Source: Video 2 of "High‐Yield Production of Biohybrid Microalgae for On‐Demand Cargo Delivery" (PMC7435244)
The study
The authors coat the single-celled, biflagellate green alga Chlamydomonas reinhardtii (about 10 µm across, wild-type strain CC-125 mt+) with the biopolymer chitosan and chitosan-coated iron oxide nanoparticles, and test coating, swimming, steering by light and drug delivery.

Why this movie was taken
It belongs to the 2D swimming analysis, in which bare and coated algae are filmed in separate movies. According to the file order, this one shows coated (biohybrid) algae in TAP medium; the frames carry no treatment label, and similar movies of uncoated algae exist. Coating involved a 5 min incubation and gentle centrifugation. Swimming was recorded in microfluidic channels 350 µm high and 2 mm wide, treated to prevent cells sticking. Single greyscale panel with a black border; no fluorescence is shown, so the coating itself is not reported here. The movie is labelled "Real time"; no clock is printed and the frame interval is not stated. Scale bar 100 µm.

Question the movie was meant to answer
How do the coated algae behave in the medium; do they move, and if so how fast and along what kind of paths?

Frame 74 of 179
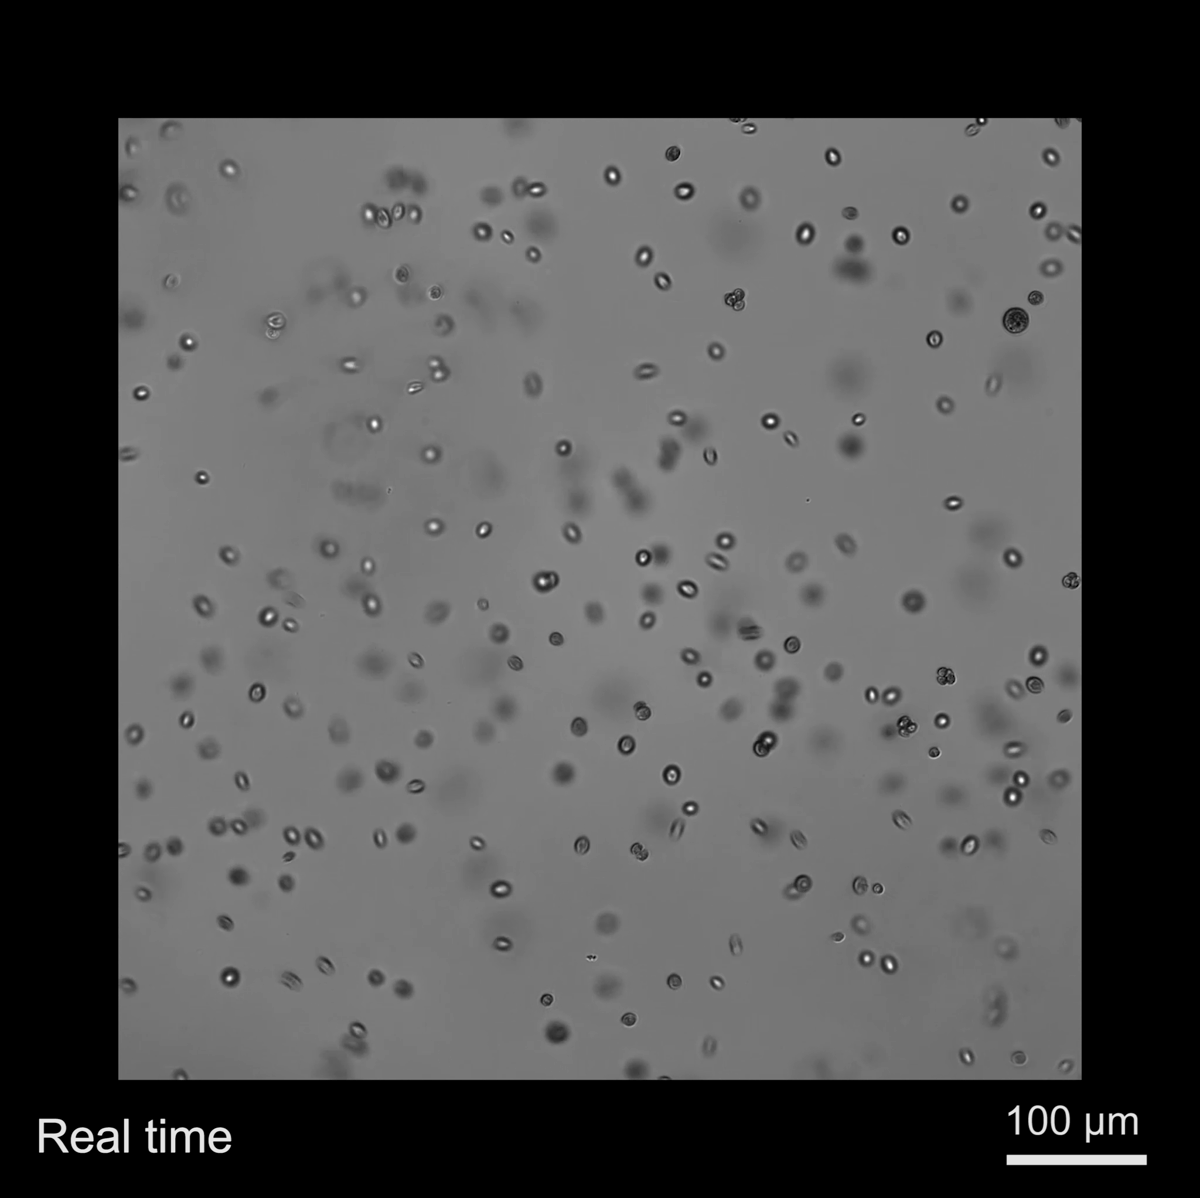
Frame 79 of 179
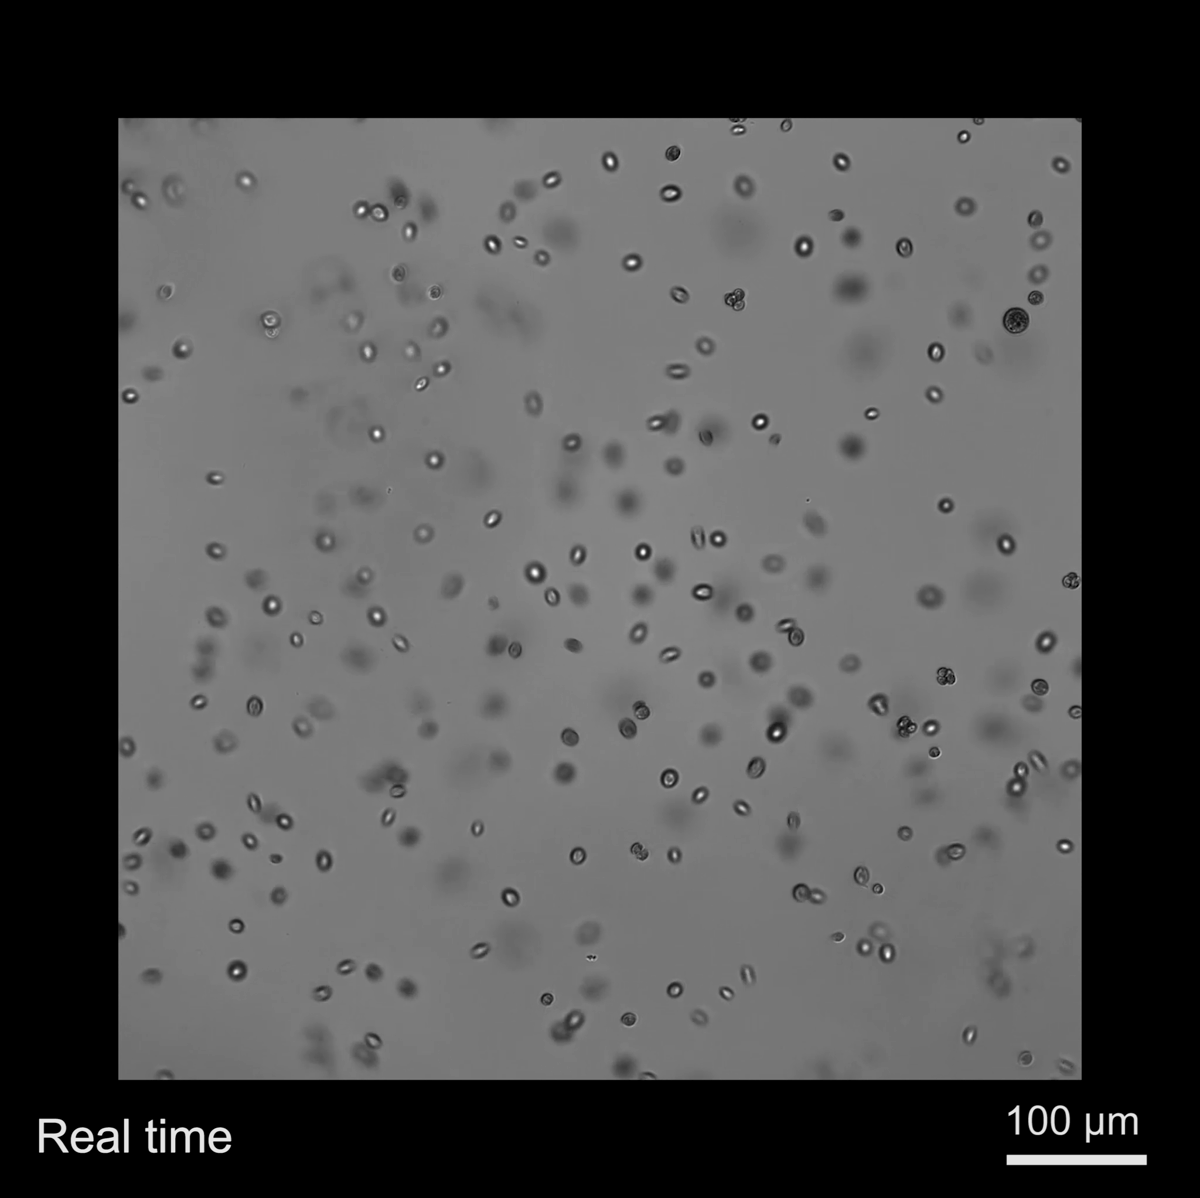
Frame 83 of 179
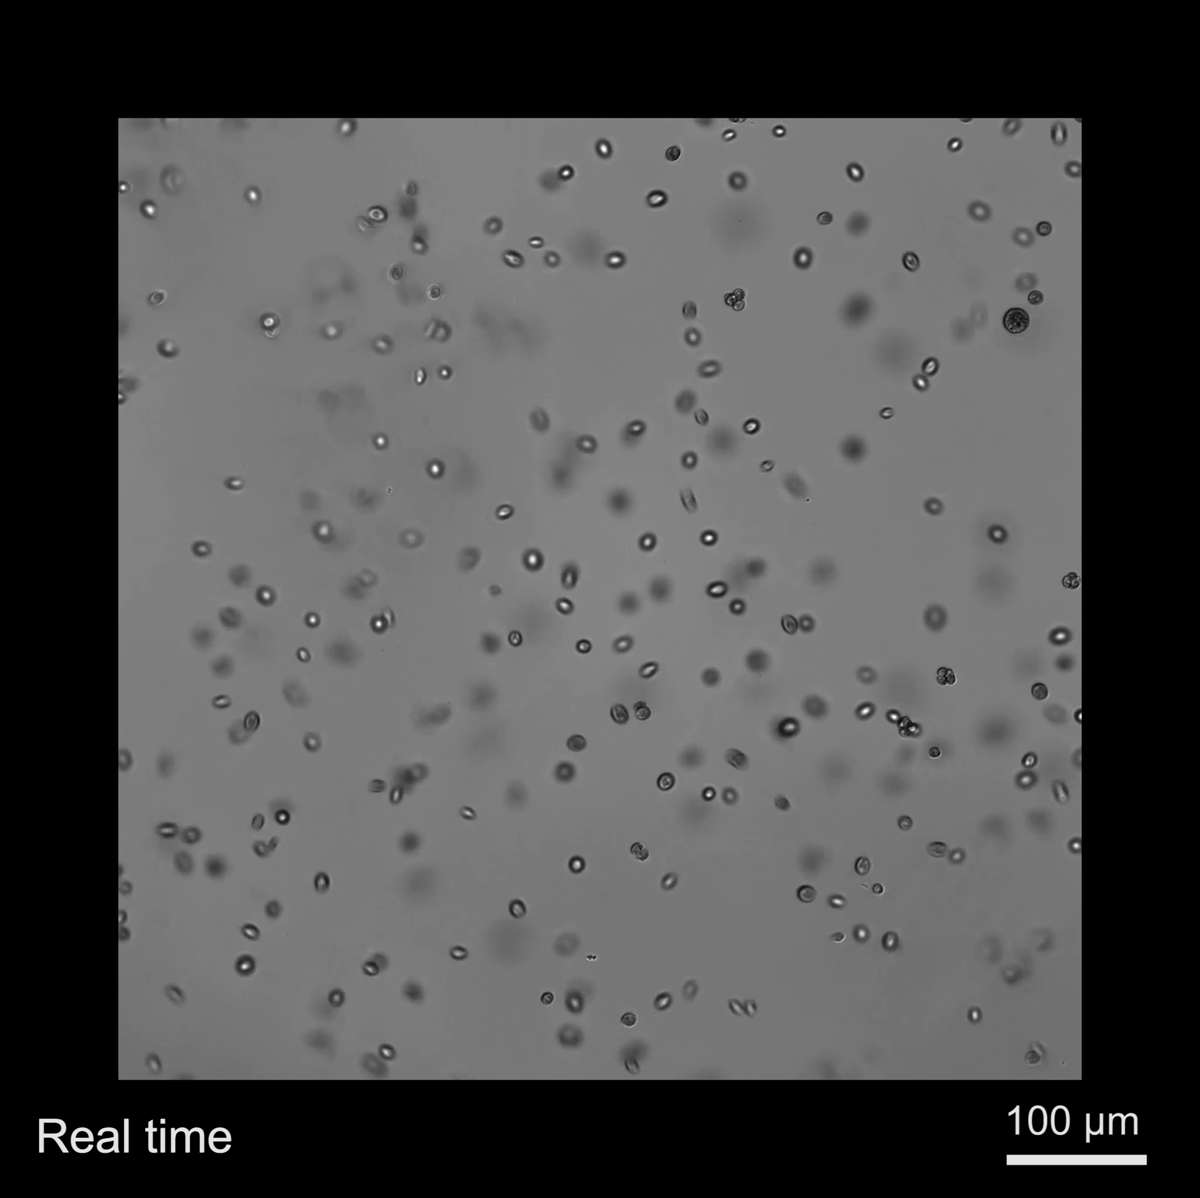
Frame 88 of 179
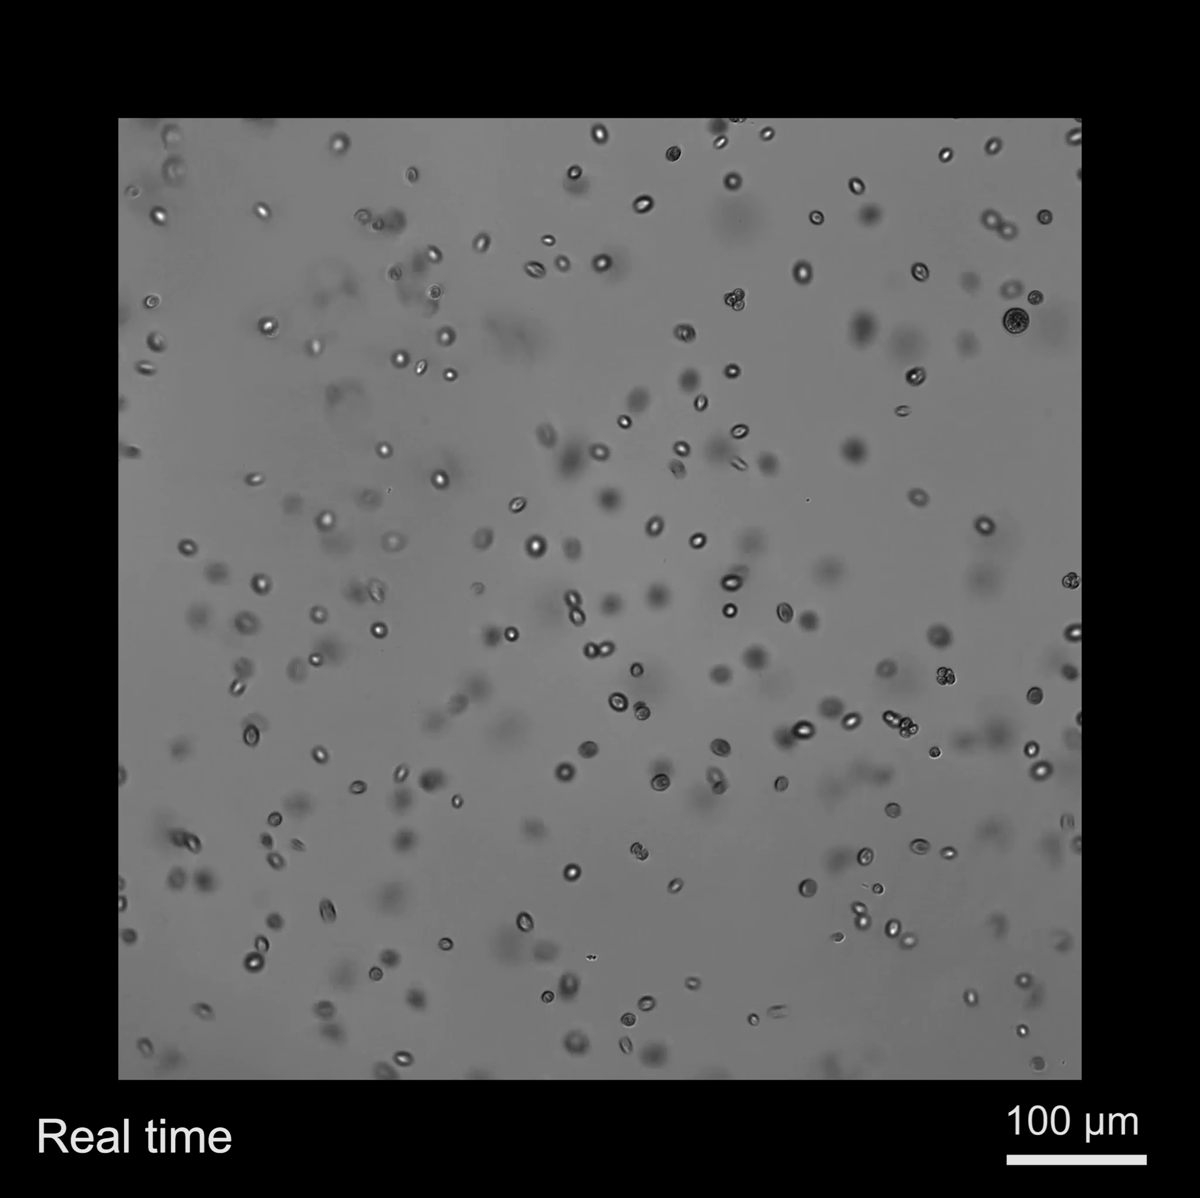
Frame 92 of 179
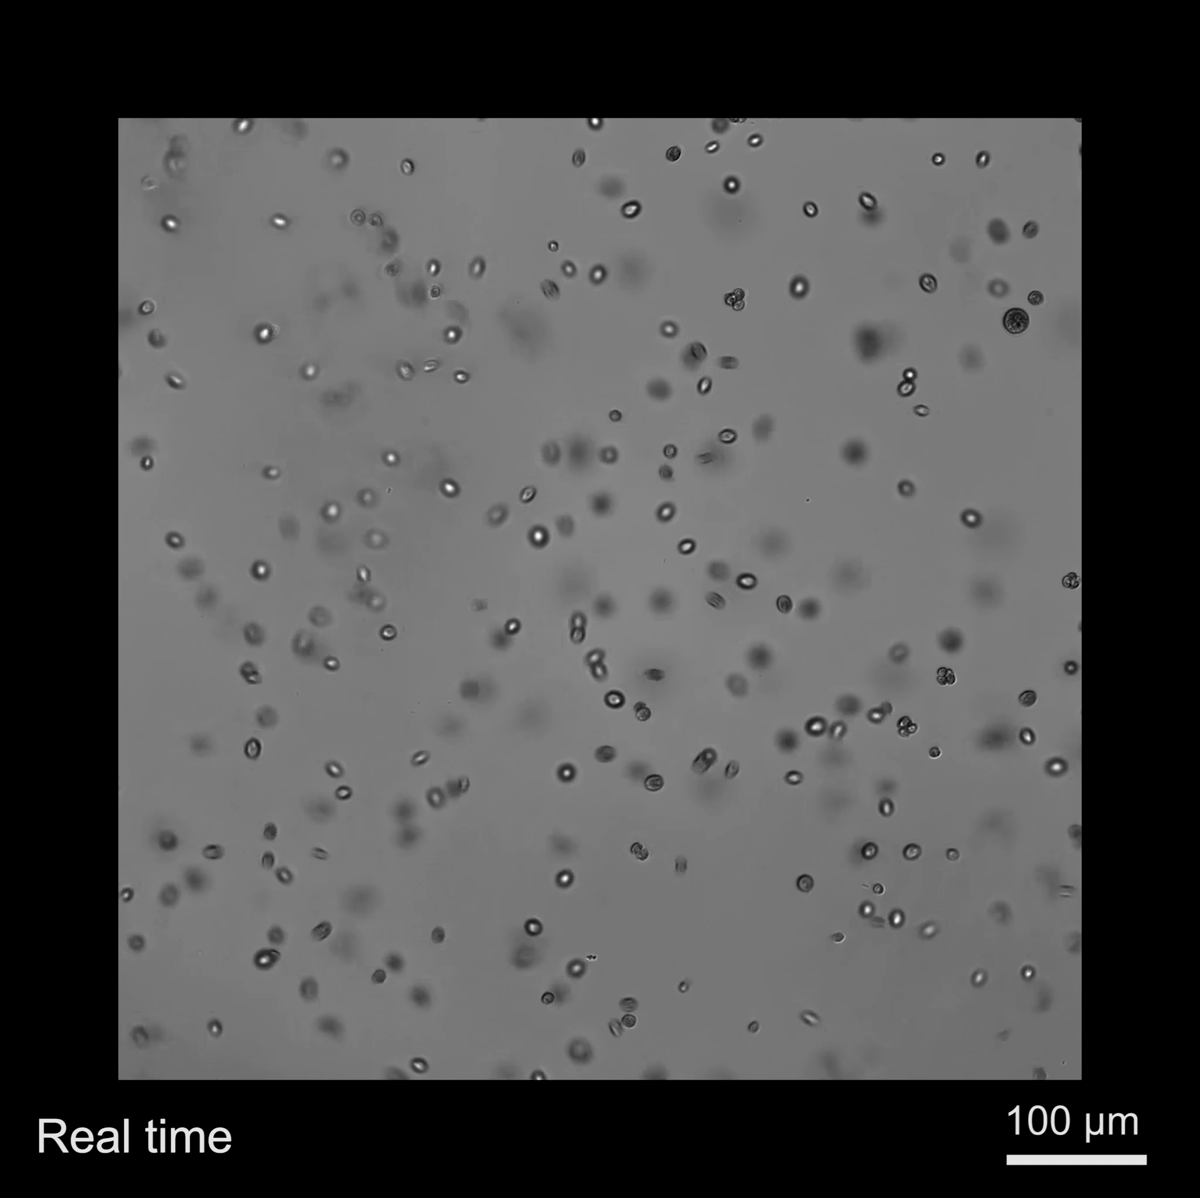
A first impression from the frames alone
Two coated cells weave with a regular period of about 25 frames, as expected of helical swimming with body roll. Following both ovals through the close-ups, each alternates between flatter and steeper stretches, and its long axis swings with the path. The lower cell climbs steeply near frames 75, 100, 126 and 151. The upper one does so near 108, 136 and 162. The spacing is about 25-28 frames in both, with a net advance of roughly 48-58 µm per cycle (read by eye from the sheets). The two are out of phase, so stage motion or flow does not explain it. The notes treated short pieces of such tracks as uneven pull or a possible helix arc and never joined them. If the file plays at 30 frames per second, which is a guess, the period is about 0.9 s. That is close to the 1-2 Hz body roll known for uncoated cells, so roll and helical steering probably survive the coating. It would also give an internal clock for a movie without one.

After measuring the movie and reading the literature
Coated algae still swim along rhythmically wavy paths
Some green algae coated with chitosan and iron particles swim along wavy paths that repeat about every 50 micrometres, which fits the corkscrew swimming known for uncoated algae, though the corkscrew itself was not seen.

The tests that would prove body roll could not be completed. No eyespot was followed, focus and brightness did not follow the turns, and the untreated bare movie gave too few usable tracks. What follows is a rhythm in projected paths, in one movie.

The rhythm is there. With repeated frames removed, 5 of the reader's 7 named climbs were recovered: the lower cell's heading peaks at frames 104, 127 and 154, and the upper cell's at 109 and 137. Each advances 44-64 µm per cycle. The oval's long axis swings with heading, tightly in the upper cell (0.91) and loosely in the lower (0.63). Stationary clumps stay still and cells share little common motion, so stage or flow is an unlikely cause.

Across 46 long tracks, turning reverses after about 10 frames and returns after about 22. In 200 simulated sets of tracks, neither a persistent wanderer nor one that drifts back to a mean heading reached this return peak. On the trough-to-peak difference, however, the second kind did so in about 7% of sets. Single cells are weaker evidence: 24 of 46 look periodic where about 13 would by chance, and a sinusoid fit found only 5 of 89, as chance predicts. The period is therefore approximate and not shown for every cell.

The likeliest cause is ordinary helical swimming. Distance per cycle, median 50 µm in those 24 tracks, is close to the 60 µm pitch expected for uncoated cells. On an assumed 30 frames per second the rhythm is 1.1-1.3 Hz, within the known 1-2 Hz; at 25 it would be 0.9-1.1 Hz. A flat side-to-side weave would look the same.

It does not clearly repeat elsewhere. Twice-centrifuged bare cells show a marginal, faster rhythm in 9 of 15 tracks; the bare movie and one coated fluorescence movie show none that I could measure. Speed and turning rate rise together in 24 coated cells (rho 0.53), which hints at a kept pitch but says nothing about coating.

Figure 2D draws wavy paths for both groups, and the text read gives speeds but no helix, roll or period. Supplementary figure images were not opened. Since helical swimming is long known and the paper reports retained phototaxis, this is an expected case, not a discovery. Fast filming of bare and coated cells with the eyespot visible would settle it.

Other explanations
1. Flat left-right steering without roll: predicts the same projected path and axis lock (two cells); the focus test was silent. Not excluded, about 15%.
2. Irregular wandering with a return to mean heading: rejected on peak height (p=0.005 strict, 0.020 loose) but not on trough-to-peak difference (p=0.075 and 0.10). Many single cells cannot be told from it (28% false calls for the persistent-walk null; sinusoid fit 5 of 89). About 12%.
3. Uneven particle load as the source of the rhythm: predicts no common period; untested because particles are not visible in S2. About 3%.
4. Stage motion or flow: disfavoured; clumps are still and common motion is small.
5. Frame repeats or identity swaps: repeats were removed. Crops of both cells are continuous, but cell 148 blurs at 146-170, so its last cycle is less secure.

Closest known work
Nearest opened: PMC7616094 (passages): uncoated Chlamydomonas, roll 1.5-2.5 Hz (measured 1.67 ± 0.35 Hz), expected helix radius about 2 µm and pitch about 60 µm. PMC7617974 (passages): roll 1-2 Hz on left-handed helices, model pitch about 95 µm. Same behaviour; the cells are not described as coated in what I read. What is left as new is only a rough period and distance per cycle in a coated population.
PMC7435244 (source, opened): speeds, paths and phototaxis only.
Not opened: PMC12254743 (surface-modified Chlamydomonas microrobots), PMC9683786 (single-cell motility), PMC7006616 (Chlamydomonas tracking). No report of helix period in coated Chlamydomonas appeared in the searches of titles and abstracts; full texts were not searched.

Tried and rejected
Against my reading: sinusoid fits no better than null (5 of 89 pass); trough-to-peak difference not beyond a mean-reverting null (p=0.075 and 0.10); loose-set bootstrap peak interval includes zero; S1 no peak (p=0.14 and 0.57), S5 p=0.25 on one null, S3 1 of 5; no reliable focus or brightness coupling, one radius lag at |z| 4.4 among many lags not trusted; speeds above the printed mean (75-80 µm/s over all moving tracks). A rho of 0.97 for speed and frequency came from 5 selected tracks and is discarded.
Methods dropped: first linker lost S5; an indexing error halved the images, fixed in checks, though S4 was still halved and was not used; moment-based axis angles were noisy; looser linking still failed in S1.

